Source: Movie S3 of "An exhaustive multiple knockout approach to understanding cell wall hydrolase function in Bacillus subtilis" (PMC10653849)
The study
Bacteria have a peptidoglycan cell wall, and enzymes called cell wall hydrolases cut bonds in it. The authors delete many hydrolase genes in combination in the rod-shaped bacterium Bacillus subtilis, and test growth, cell shape, wall turnover and response to stresses, including added salts such as magnesium.

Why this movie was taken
According to its caption it films the wild-type strain PY79, alongside a matching movie of a hydrolase mutant given the same treatment (the main text cites Movie S3 for the mutant without magnesium, so the strain is slightly uncertain). Cells are in a CellASIC BO4A plate in casein hydrolysate (CH) medium. At frame 18 the medium is exchanged for the same medium plus 20 mM Mg2+; the label "+Mg" at upper left marks this. Single panel, phase contrast, no fluorescent marker; cells look dark on a grey background. Frames are 2 min apart, 56 frames. Scale bar 5 µm.

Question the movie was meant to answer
How do the cells grow and look before and after magnesium is added, and does anything change?

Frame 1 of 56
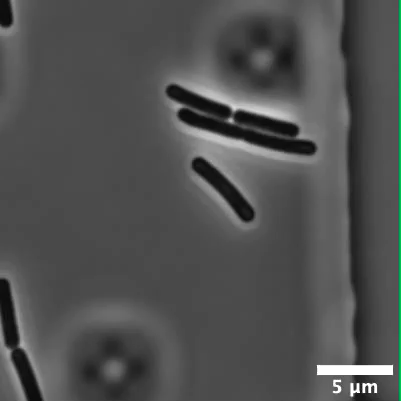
These *Bacillus subtilis* rods are each held in shape by a thick, multilayered peptidoglycan wall that resists turgor. From other work, the elongation machinery (MreB filaments with their associated synthases) and the bifunctional PBPs build new peptidoglycan at the membrane along the cylinder. New strands appear to crosslink only to one another, while older layers shift outward, bear the turgor and are finally degraded (PMC12276332). Hydrolases, chiefly the D,L-endopeptidases LytE and CwlO, cut crosslinks in the stressed wall so that it can expand (PMC7299342). At midcell, FtsZ directs septum synthesis, and other hydrolases such as LytF then split the septum to free the daughters. Magnesium rescues the shape of *mreB* mutants, probably by restraining hydrolase activity (PMC8782873), so the coming shift to 20 mM Mg2+ asks whether growth or shape depends on that balance.

For now, in CH medium without the added magnesium, the cells look healthy. They are uniformly phase-dark, which means dense, intact cytoplasm, and they are smooth, gently curved and about 1 µm wide, with no bulging or lysis. One lone rod is about 5–6 µm long. A pair of roughly 4.5 µm cells meets at rounded new poles, so its septum has probably already been split. The 9–10 µm rod beside it has only a faint midpoint notch, consistent with two sisters still joined at a septum. This regular shape fits wild type but cannot settle the strain, and one frame cannot show growth rate.

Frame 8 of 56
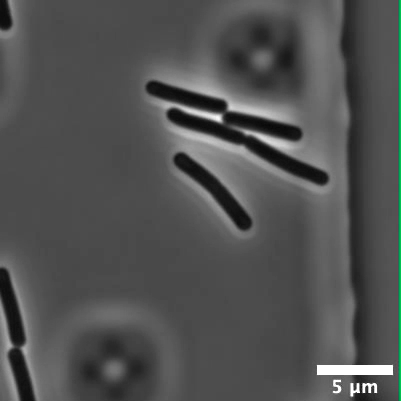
The cells are growing steadily without added magnesium, so wall synthesis and the crosslink cutting that lets the cylinder expand are keeping pace. Over 14 minutes the lone rod lengthens from about 5.6 to 6.8 µm, and the other measurable cells gain a similar 20% or so. This implies a length doubling time of roughly 45–55 minutes. Width stays near 1 µm and the cytoplasm stays dark, so the added wall is going into length without loss of shape or integrity.

The long rod's midpoint notch deepens and its halves progressively bend apart there, supporting the earlier reading of two sisters at a septum. Autolysins such as LytF are probably splitting that septum from its edge while growth pushes the sisters against the neighbouring pair. In that pair, the inner poles shift past each other, most clearly in the last few minutes, so any remaining link between them must be weak or flexible. The lone rod shows no constriction yet.

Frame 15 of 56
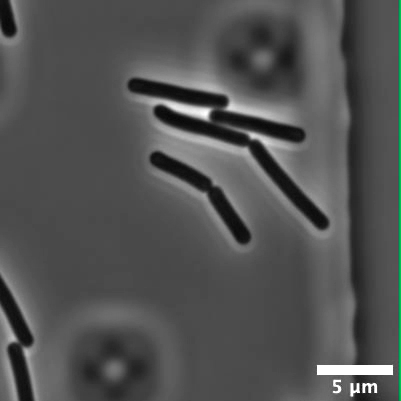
The lone rod divides without added magnesium, so its septal hydrolases are working. It is smooth at first, a midcell notch appears about 4 minutes into the interval, and it deepens over the next 10 minutes until two rods of about 4.5 µm hinge at a narrow contact. In *B. subtilis* the cross-wall is normally built before it is split, and phase contrast barely shows an intact one. So the notch probably marks autolysins such as LytF cutting a septum already in place, and its earlier absence did not mean there was none.

The older sisters nearby swing to a sharper angle but still touch at their new poles, perhaps through a last strip of wall. At the field's edge, another pair's facing poles slip sideways past each other, suggesting their link is weak or gone.

Elongation continues at about 20–25% in 14 minutes, a doubling time near 45 minutes, with width steady and no lysis. This is the pre-magnesium baseline.

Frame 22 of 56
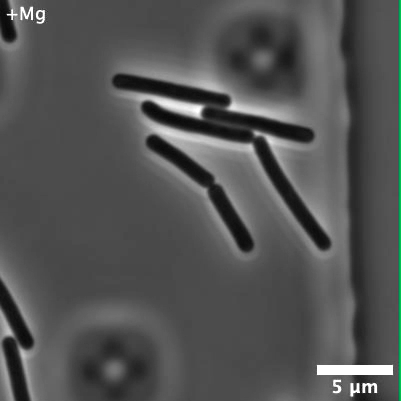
The cells slow briefly as the medium changes to 20 mM magnesium, yet they keep their rod shape and never stop lengthening for long. In the 6 minutes before the switch, the uppermost rod, its partner and the lone rod's two daughters taken together each gain about 9–10%. In the 8 minutes after it they gain only 7–8%, so the length doubling time stretches from roughly 45–50 to about 75–85 minutes. The slowest stretch is the first 4 minutes, when they add only about 1–3%. One older sister, followed from just after the switch, also lengthens slowly.

Separate cells at different stages slow together, which points to the medium change rather than to any one cell's cycle. Magnesium may be restraining the hydrolases that let the cylinder expand, since excess Mg2+ reduces autolysis in wild-type cells (PMC8782873). A slight osmotic upshift or the exchange itself could explain it equally well; much larger upshifts are known to slow cell extension (PMC11279060). Width stays near 1 µm and the cytoplasm stays dark, with no clear shrinkage or lysis, so any osmotic effect is small.

Facing poles of the uppermost pair slide further past each other, so these cells are no longer firmly joined. The older sisters swing to a sharper angle, and one bows as it grows. The most recent daughters still hinge at a narrow contact, and no new constriction appears, so septum splitting under magnesium remains untested.

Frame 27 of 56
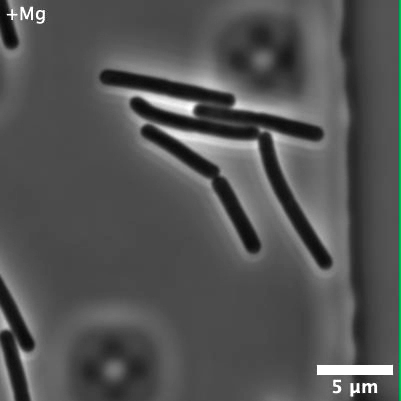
The cells recover their elongation about 10–18 minutes into 20 mM magnesium, so the slowdown at the switch was transient. The measurable cells gain roughly 13–16% in 10 minutes, including the uppermost rod, which goes from about 7.9 to 9.0 µm. This implies a doubling time near 50–60 minutes, close to the rate before the switch. A brief dip with recovery suggests that the cells adapted to the new medium; it does not tell magnesium from the exchange itself, but it argues against a lasting block of wall expansion. Steady width and dark cytoplasm show that synthesis and crosslink cutting remain matched.

Division is less clear. The longest rods reach 9–10 µm without a definite notch, whereas the lone rod notched at a shorter length before magnesium. Septa may be present but unsplit. Magnesium could be slowing the autolysins, but variation between cells explains this equally well. The rod beneath the uppermost one develops a slight midcell kink, perhaps the start of splitting.

The older sisters still touch at their new poles, and one curves more strongly near that contact, as if growing against a tether or its neighbours.

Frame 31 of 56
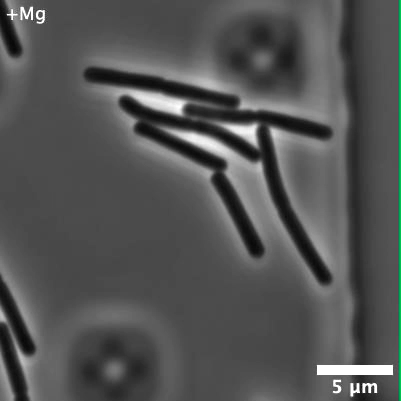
Cells about 18–26 minutes into magnesium are elongating at close to their old pace and are now cutting new septa, so the added ion blocks neither wall expansion nor septum splitting. The measurable rods gain about 10–15% in 8 minutes, a doubling time near 40–60 minutes. That roughly matches the pre-magnesium baseline and makes a lasting slowdown unlikely.

The lower rod at the field's edge notches around frames 28–29 and the notch deepens over the next few minutes, probably as autolysins such as LytF open a finished septum. The rod beneath the uppermost one turns its midcell kink into a notch over the last few minutes, though a neighbour's pole pressing beside that site may add to the bend. The 10 µm uppermost rod shows only a fainter midpoint notch, so the late notching noted earlier looks more like a delay or cell-to-cell variation than a block.

The older sisters' poles come apart: one slides more than 1 µm down the other's flank, mostly after frame 29. Any firm tether has therefore gone, and growth pressure probably drove the slip. The recent daughters' facing poles also begin to slip sideways. Width stays steady, with no lysis.

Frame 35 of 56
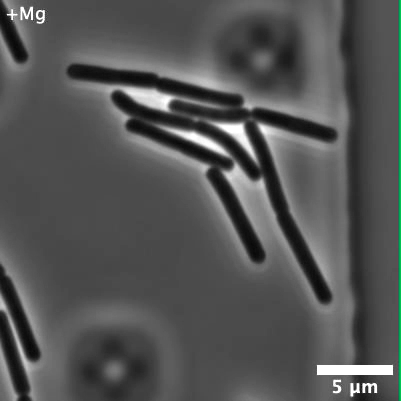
Septum splitting now proceeds in several cells 26–34 minutes into magnesium, so the autolysins that separate daughters, probably including LytF, are clearly active. The uppermost rod's faint notch deepens into a clear break between two cells of nearly 6 µm. The rod beneath it opens a visible gap at its notch, leaving its daughters barely joined. Both older sisters also become notched near midcell by the end, their close timing fitting cells born from the same division. This weakens the earlier idea that magnesium holds back splitting, although one of these sisters reached about 12 µm before notching, so a modest delay remains possible.

That sister's smooth bend becomes two straighter halves meeting at the notch, probably because the opening septum acts as a hinge and relieves bending stress.

Individual rods gain about 14–15% in 8 minutes, a doubling time near 40–45 minutes, matching baseline. The lone rod's daughters, now 7–7.5 µm, show no notch as their facing poles slide further past each other. Width stays steady, with no lysis.

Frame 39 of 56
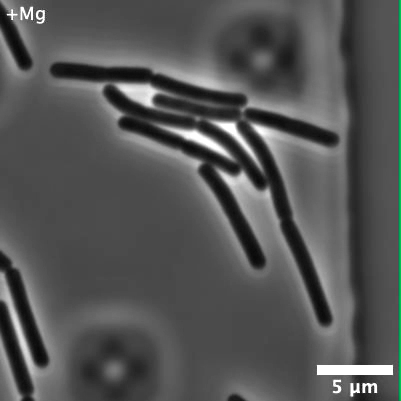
The cells keep splitting septa 34–42 minutes into magnesium, with a new generation now beginning to separate. One daughter of the original lone rod develops a midcell notch around frames 37–38, at about 8 µm. That is roughly 54 minutes after its parent first notched, close to one length doubling. Its sister, nearly 8 µm, is still smooth, so notch timing varies even between cells from one division.

The left-hand daughter of the uppermost rod also notches near midcell at only 6.7 µm, soon after its own birth septum opened. Its new septum was probably being built before the old one was fully split. Earlier notches keep opening, and one freed daughter bows where neighbours crowd it.

Rods gain about 10–15% in 8 minutes, a doubling time near 40–55 minutes, so elongation stays close to baseline. Width holds and nothing lyses. One crowded cell looks paler but still lengthens, so a slight tilt or lift out of focus is likelier than loss of cytoplasm.

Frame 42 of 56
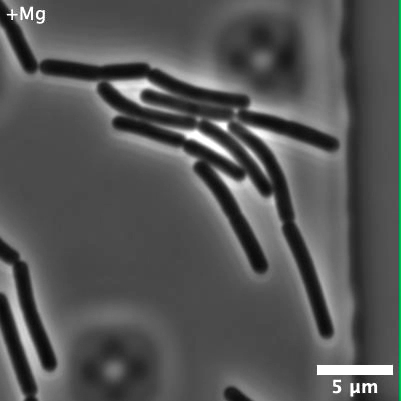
Cells 42–48 minutes into magnesium keep elongating and completing septum splitting, so the wall-cutting enzymes for both jobs remain active. Measurable rods gain roughly 6–10% in 6 minutes, compatible with the earlier rate given the error over so short a step, and width holds without lysis.

The notched daughter of the original lone rod opens into two cells of nearly 5 µm, hinged at a narrow gap by frame 42. Its sister, now about 8.5 µm, shows at most a faint midpoint kink. The upper-left pair bends at its notch as its outer pole nearly meets an approaching cell, so splitting, end-on pushing, or both may cause the bend.

Growth forces also bend cells without a clear notch. A straight rod at the field's edge progressively bends as its partner pushes past its pole, although an unseen septum could contribute. The rod nearest the chamber wall barely advances its outer tip; its inner pole moves into the cluster, probably helping shift the paler cell and bow its neighbour.

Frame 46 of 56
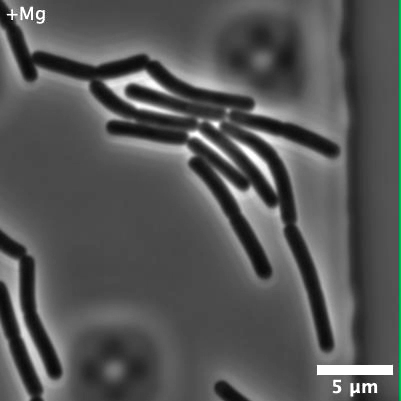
A further round of septum splitting begins 48–56 minutes into magnesium, so septal autolysins remain active. The smooth sister from the original lone rod acquires a clear midpoint notch by frame 46, at about 9.4 µm. It lags its sibling by roughly 16 minutes, which shows how loosely timed splitting is between cells of one division. One bowed daughter of the older sisters, on the cluster's left side, turns a midcell kink into a notch at about 7.9 µm, close to where its curve was centred. The rod nearest the chamber wall and one at the opposite field edge also become notched near midcell.

Growth drives the opened joints to sharper angles. The upper-left pair folds at its septum as its outer pole meets and slides past the approaching cell, supporting end-on pushing as a cause. The sibling's two daughters swing further apart at their hinge.

The paler cell's outer half darkens as it slides clear of its neighbours, favouring tilt or neighbour optics over cytoplasm loss. Its abrupt light-dark boundary may mark a septum.

Most measurable rods gain about 8–12% in 8 minutes, slightly below baseline but within measurement error. Width holds, with no lysis.

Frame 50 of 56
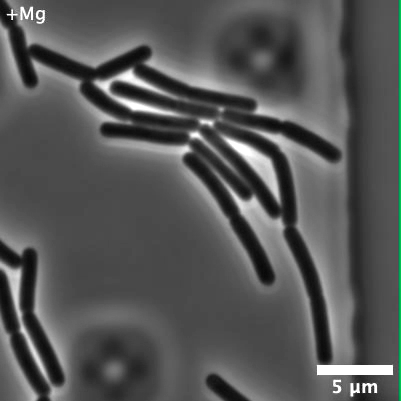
The cells open more septa 56–64 minutes into magnesium, while growth continues to reshape the cluster. The rod nearest the chamber wall turns its notch into a visible gap, as does the bowed older-sister daughter on the cluster's left side, and two cells at the opposite field edge do the same at their midcell joints. The late-notching daughter of the original lone rod deepens its constriction more gradually. The strongly bowed rod in the cluster sharpens into two straighter arms meeting at an elbow, and the long rod beyond it develops a slight midcell kink. Both probably carry septa that are starting to split, though bending under load could look similar.

The uppermost rod slips past its neighbour's pole, mainly between frames 48 and 49, and its bowed inner half straightens: the whole rod's bend falls from about 30° to 20° within those 2 minutes. Relaxation that fast suggests end-on pushing bent it elastically, rather than its wall having grown permanently curved. Some of the bend sat at midcell, however, so a hinge at an unopened septum could account for part of it.

Measurable rods gain about 7–11%, again slightly below baseline. A mild slowdown or crowding is possible, but measurement error could also explain it. Width holds, with no lysis.

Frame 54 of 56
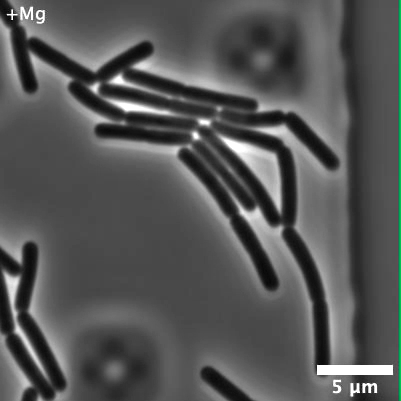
The cells carry septum splitting further 64–72 minutes into magnesium, and their opening joints yield as growth loads the cluster. The elbowed rod gains a real notch at its bend and the long rod beyond it turns its kink into a notch, supporting septa there rather than bending alone. The uppermost cluster rod also notches more clearly. In the paler cell, a small cleft appears at the light-dark boundary, supporting the suspected septum.

The pair nearest the chamber wall buckles at its opened joint, mostly after frame 51. Its inner half bows and its outer half swings steeply, probably because lengthening cells push from both sides of a hinge while neighbours block the inner pole. The inner half also pales near that crowded pole, again favouring tilt or neighbour optics, though lost density is not excluded.

Most measurable rods gain about 6–13%, so a mild slowdown remains possible but unproven. Width holds, with no lysis.

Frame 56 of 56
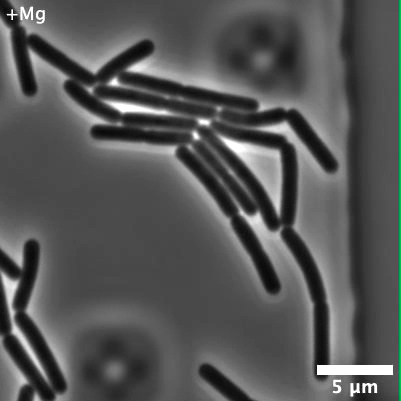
The cells are still elongating and opening septa 72–76 minutes into magnesium. The lowest rod on the cluster's left side, a daughter in the original lone rod's lineage, gains a faint midcell notch at about 6.5 µm, probably autolysins starting to split a finished septum. Its crowded sister, about 6.3 µm, narrows slightly at midcell too and may be following. Clear tips advance enough to lengthen their rods by about 3–6% in 4 minutes, too short a step to resolve the suspected mild slowdown.

The growing cells keep folding at opened joints. The elbowed rod's two arms approach a right angle at their notch, and near the chamber wall the inner daughter bows slightly more as the outer one swings steeper. This fits end-on growth pressure acting on flexible hinges.

Across the movie, the cells stay about 1 µm wide and none visibly lyses. The switch to 20 mM magnesium is followed by a dip to roughly half the growth rate for about 8 minutes, then recovery, with no clear lasting change in shape or separation. Such resilience is expected if wall synthesis and cutting were already balanced, as in wild type, but it cannot prove the strain. Without an exchange that adds no magnesium, the dip cannot be assigned to the ion.

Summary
*Bacillus subtilis* lengthens by building new peptidoglycan at the membrane along its cylinder while older layers move outward and are degraded (PMC12276332). Hydrolases (from other work, chiefly LytE and CwlO) cut the crosslinks that let the wall expand. Other autolysins, such as LytF, split finished septa. Before magnesium (0–34 min) the rods are smooth, about 1 µm wide, and mostly double in length in roughly 40–50 minutes. The lone rod notches at about 18 minutes and becomes two hinged daughters. At the switch to 20 mM magnesium at 34 minutes, the tracked cells slow together to a doubling time near 75–85 minutes for about 8 minutes, then recover. The first new notches appear at about 56–60 minutes, by 68 minutes several cells are splitting, and further rounds follow to the end. The lone rod's lineage reaches at least five compartments totalling about 25 µm. As the cluster fills, lengthening cells press end-on, slip past freed poles, bow, and fold at opened septa, most sharply at 100–110 minutes. Width holds and no cell visibly lyses.

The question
The cells grow as regular rods before and after magnesium, with no clear change in shape, integrity or ability to separate (compare frames 1, 22, 35 and 56). Growth does change, briefly: about 45–50 minutes per doubling just before the switch, 75–85 minutes over frames 18–22, and about 45–60 minutes again by frames 22–31. A later slowing, to about 60 minutes in the lone rod's lineage after frame 42, could come from crowding. The movie answers the question well for shape and only partly for growth: the dip is clear, but an exchange without magnesium is needed to assign it to the ion. In the matching movie of the ΔRLPAs ΔcwlO mutant, growth also nearly stops at the same frame. There, however, the one rod followed throughout goes from doubling in about 60 minutes before magnesium to 80–90 minutes long afterwards. The fuller recovery here fits wild type but does not prove the strain.

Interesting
First, the tracked cells slow together at the switch and recover within about 10 minutes (frames 18–22). Magnesium may restrain hydrolases until the cells adjust, as excess Mg2+ inhibits autolysis in wild type (PMC8782873), or the cells may be answering a small osmotic or mechanical jolt. The dip is clear, the cause a guess. A mock exchange, an osmotically matched sugar and several magnesium doses would separate these.

Second, sisters split at different times: the lone rod's two daughters notch about 16 minutes apart (frames 37–38 and 46). Autolysin levels may differ between sisters, or their septa may finish at different times. The lag is clear, the cause a guess. A membrane dye with a *lytF* reporter would separate these.

Third, a bowed rod straightens when it slips free (frames 48–49), its bend falling from about 30° to 20° in 2 minutes, suggesting elastic bending rather than permanently curved growth. I am moderately confident, since part of the bend lay at midcell, where a notch opens later. Bending cells in microchannels for different times, then releasing them, would show when curvature becomes fixed.

